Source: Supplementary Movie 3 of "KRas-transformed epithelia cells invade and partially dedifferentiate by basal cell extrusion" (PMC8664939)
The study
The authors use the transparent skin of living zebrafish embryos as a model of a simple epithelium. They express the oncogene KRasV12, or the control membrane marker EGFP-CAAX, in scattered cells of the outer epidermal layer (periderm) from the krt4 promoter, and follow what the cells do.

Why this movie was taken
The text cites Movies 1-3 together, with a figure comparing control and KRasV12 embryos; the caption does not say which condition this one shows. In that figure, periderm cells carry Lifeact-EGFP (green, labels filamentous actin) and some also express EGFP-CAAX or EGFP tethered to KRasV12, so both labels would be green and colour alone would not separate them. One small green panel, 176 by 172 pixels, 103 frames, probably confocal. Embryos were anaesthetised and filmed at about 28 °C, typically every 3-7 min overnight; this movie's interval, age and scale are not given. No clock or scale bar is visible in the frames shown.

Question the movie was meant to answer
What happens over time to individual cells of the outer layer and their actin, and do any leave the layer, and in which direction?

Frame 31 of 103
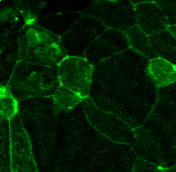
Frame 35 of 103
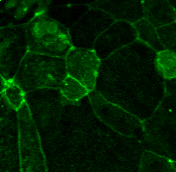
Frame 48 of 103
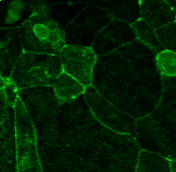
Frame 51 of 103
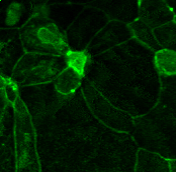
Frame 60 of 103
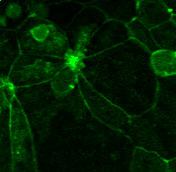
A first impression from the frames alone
A retained body switches repeatedly between a bright crisp ring and a faint blur: possible actin flashes on an engulfed cell remnant. Seen: after the first cell closes, one body settles in the large cell's apex. It is a bright filled vesicle or ring at frames 44-50, nearly lost at 51-62 except for a crisp outline at 60, filled at 65-70, diffuse at 73-85, a strong ring within one step at 86-88, blurred at 91, and a hollow ring at 94-103. Junctions of the same cell change less in several of these steps, for example 85 to 86. The notes put this down to focus. Established: phagosomes can reacquire actin coats in episodes. Inference: the large periderm cell may have engulfed a remnant that recruits actin in bursts, or an intact rounded cell may be moving up and down below the sheet. Its survival for about 70 frames without visible shrinkage is unusual for simple debris.

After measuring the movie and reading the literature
Swallowed body flashes while its cell dims
In one skin cell of one living zebrafish embryo, a round body, probably a swallowed piece of a departing neighbour, lit up at least 16 times in 54 frames, and the rest of that cell dimmed as it did so, as if label, probably actin, moved to the body and back.

This is one body in one cell of one embryo, and the tests that would settle its nature (z-stack, phagosome marker, separate actin colour) cannot be run on a one-colour film.

When the first cell closes out of the sheet, a bright bud appears in the adjoining large, speckled periderm cell at frame 20. By frame 25 it is a ringed body beside the closure site; it moves inward, at times as two unequal rings. No such body is visible in the cell beforehand, and it remains to the end.

The first reader noticed it alternating between crisp ring and blur. Every frame examined, the switching is real and much faster than stated: 16 isolated one-frame flashes in the 54 frames 41-94, with alternation on every frame in 83-92. The interval is not given; Fig. 1d suggests roughly 4 min, so the true rhythm may be faster and aliased.

If focus drifted, other cells should follow; they do not. Instead a correlation map drew the outline of the host cell. As the body brightens, the rest of that cell dims (r=-0.96; four consecutive windows), evenly across its area, ending at its border. Gain and loss are of similar size (+250 against -203), though not equal: the whole-cell total still rises with the body (r=+0.69). The lower junction dims too. The coupling is weaker before frame 41 (r about -0.4) and absent after 94. A second ring at the left edge alternates oppositely for part of the film, so local movement in depth is not fully excluded.

The best explanation is repeated actin coating of an engulfed remnant. Such flashes are established on phagosomes in cultured macrophages (PMC2920849), and a cited 2004 paper, not opened, reports them in epithelial cells. The main rival is the calcium-driven actin reset, where actin leaves the cortex and briefly rings the nucleus (PMC5140269). The body's late appearance beside the exit site and its occasional doubling disfavour the nucleus, but calcium could still drive the coat. Flashing and dimming are seen; phagosome, origin, actin identity and mechanism are inferred, since Lifeact and the KRas tag are both green.

The source paper shows this ring, unremarked, in Fig. 1d, and reports engulfment only as rapid loss of EGFP from dying fragments. None of four other movies repeats it: Movie 16, the only one with a comparable body, showed no coupling in a weak test; the others cannot test it. What is left as new is one living-skin example with an unexpected dimming of its whole cell.

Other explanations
1) Focus change of the whole field (about 0.03): tissue sharpness and other cells do not follow. 
2) Local up/down motion of the body or of this one cell relative to imaged depth (about 0.12): could hide the body and dim only this cell. Against: flat slope across the cell, sharp stop at the border, no halo falling with distance. For: the left-edge ring in antiphase in 76-94; imperfect balance; no z data. 
3) The body is the host's own nucleus with repeated calcium-mediated actin reset, perinuclear ring rising while cortex falls (about 0.2). It predicts the antiphase and the dimmer junction well (PMC5140269). Against: the body appears only at closure, beside the exit site, and is sometimes two unequal rings; no ring or flashing in frames 1-19. Calcium pulses acting on a phagosome are not excluded. 
4) Intact cell below the sheet moving up and down (about 0.05): does not explain matching loss across the host. 
5) Bleaching, noise, registration, display scaling: cannot give a cell-shaped, alternating signal.

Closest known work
Nearest opened: PMC2920849 (passages): repeated F-actin flashes on Cryptococcus phagosomes in macrophages, median three, some 20-30 per phagosome in 18 h. Same: transient repeated coats on a retained body. Differs: cultured macrophages and a fungus; dimming of the rest of the cell not in passages read. It cites Yam & Theriot 2004, 'Repeated cycles of rapid actin assembly and disassembly on epithelial cell phagosomes', and Liebl & Griffiths 2009 (beads in macrophages); neither opened, and they may report more. 
PMC5140269 (opened, passages): calcium-mediated actin reset; cortex falls as ER/perinuclear actin rises, reversed within minutes. Same: antiphase redistribution. Differs: stimulated cultured cells, not an ingested body. 
PMC13522565 (opened, passages): zebrafish embryo surface epithelium engulfs apoptotic cells with F-actin cups. Differs: earlier stage; repeated coating of finished phagosomes not in passages read. 
PMC10110399 (abstract only): Langerhans cells engulf axon debris in adult zebrafish skin. 
Left as new: one in vivo epidermal example, and the coupled dimming of the whole host cell.

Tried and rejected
Global focus change: full-frame correlation map, sharpness index and eight other cell regions; the same measurement finds the host cell. Defocus halo: slope flat, stops at border. 'Nearly lost 51-62' and 'diffuse 73-85': effects of sampled stills. True two-frame period: not claimed, may be aliased. Exact conservation of label: not claimed (whole-cell total rises with body, r=+0.69). Left-edge ring antiphase: 76-94 only, not claimed. Same coupling in Movie 16: not found. Absolute size from the Fig. 1d bar: not used, gives implausibly large cells.

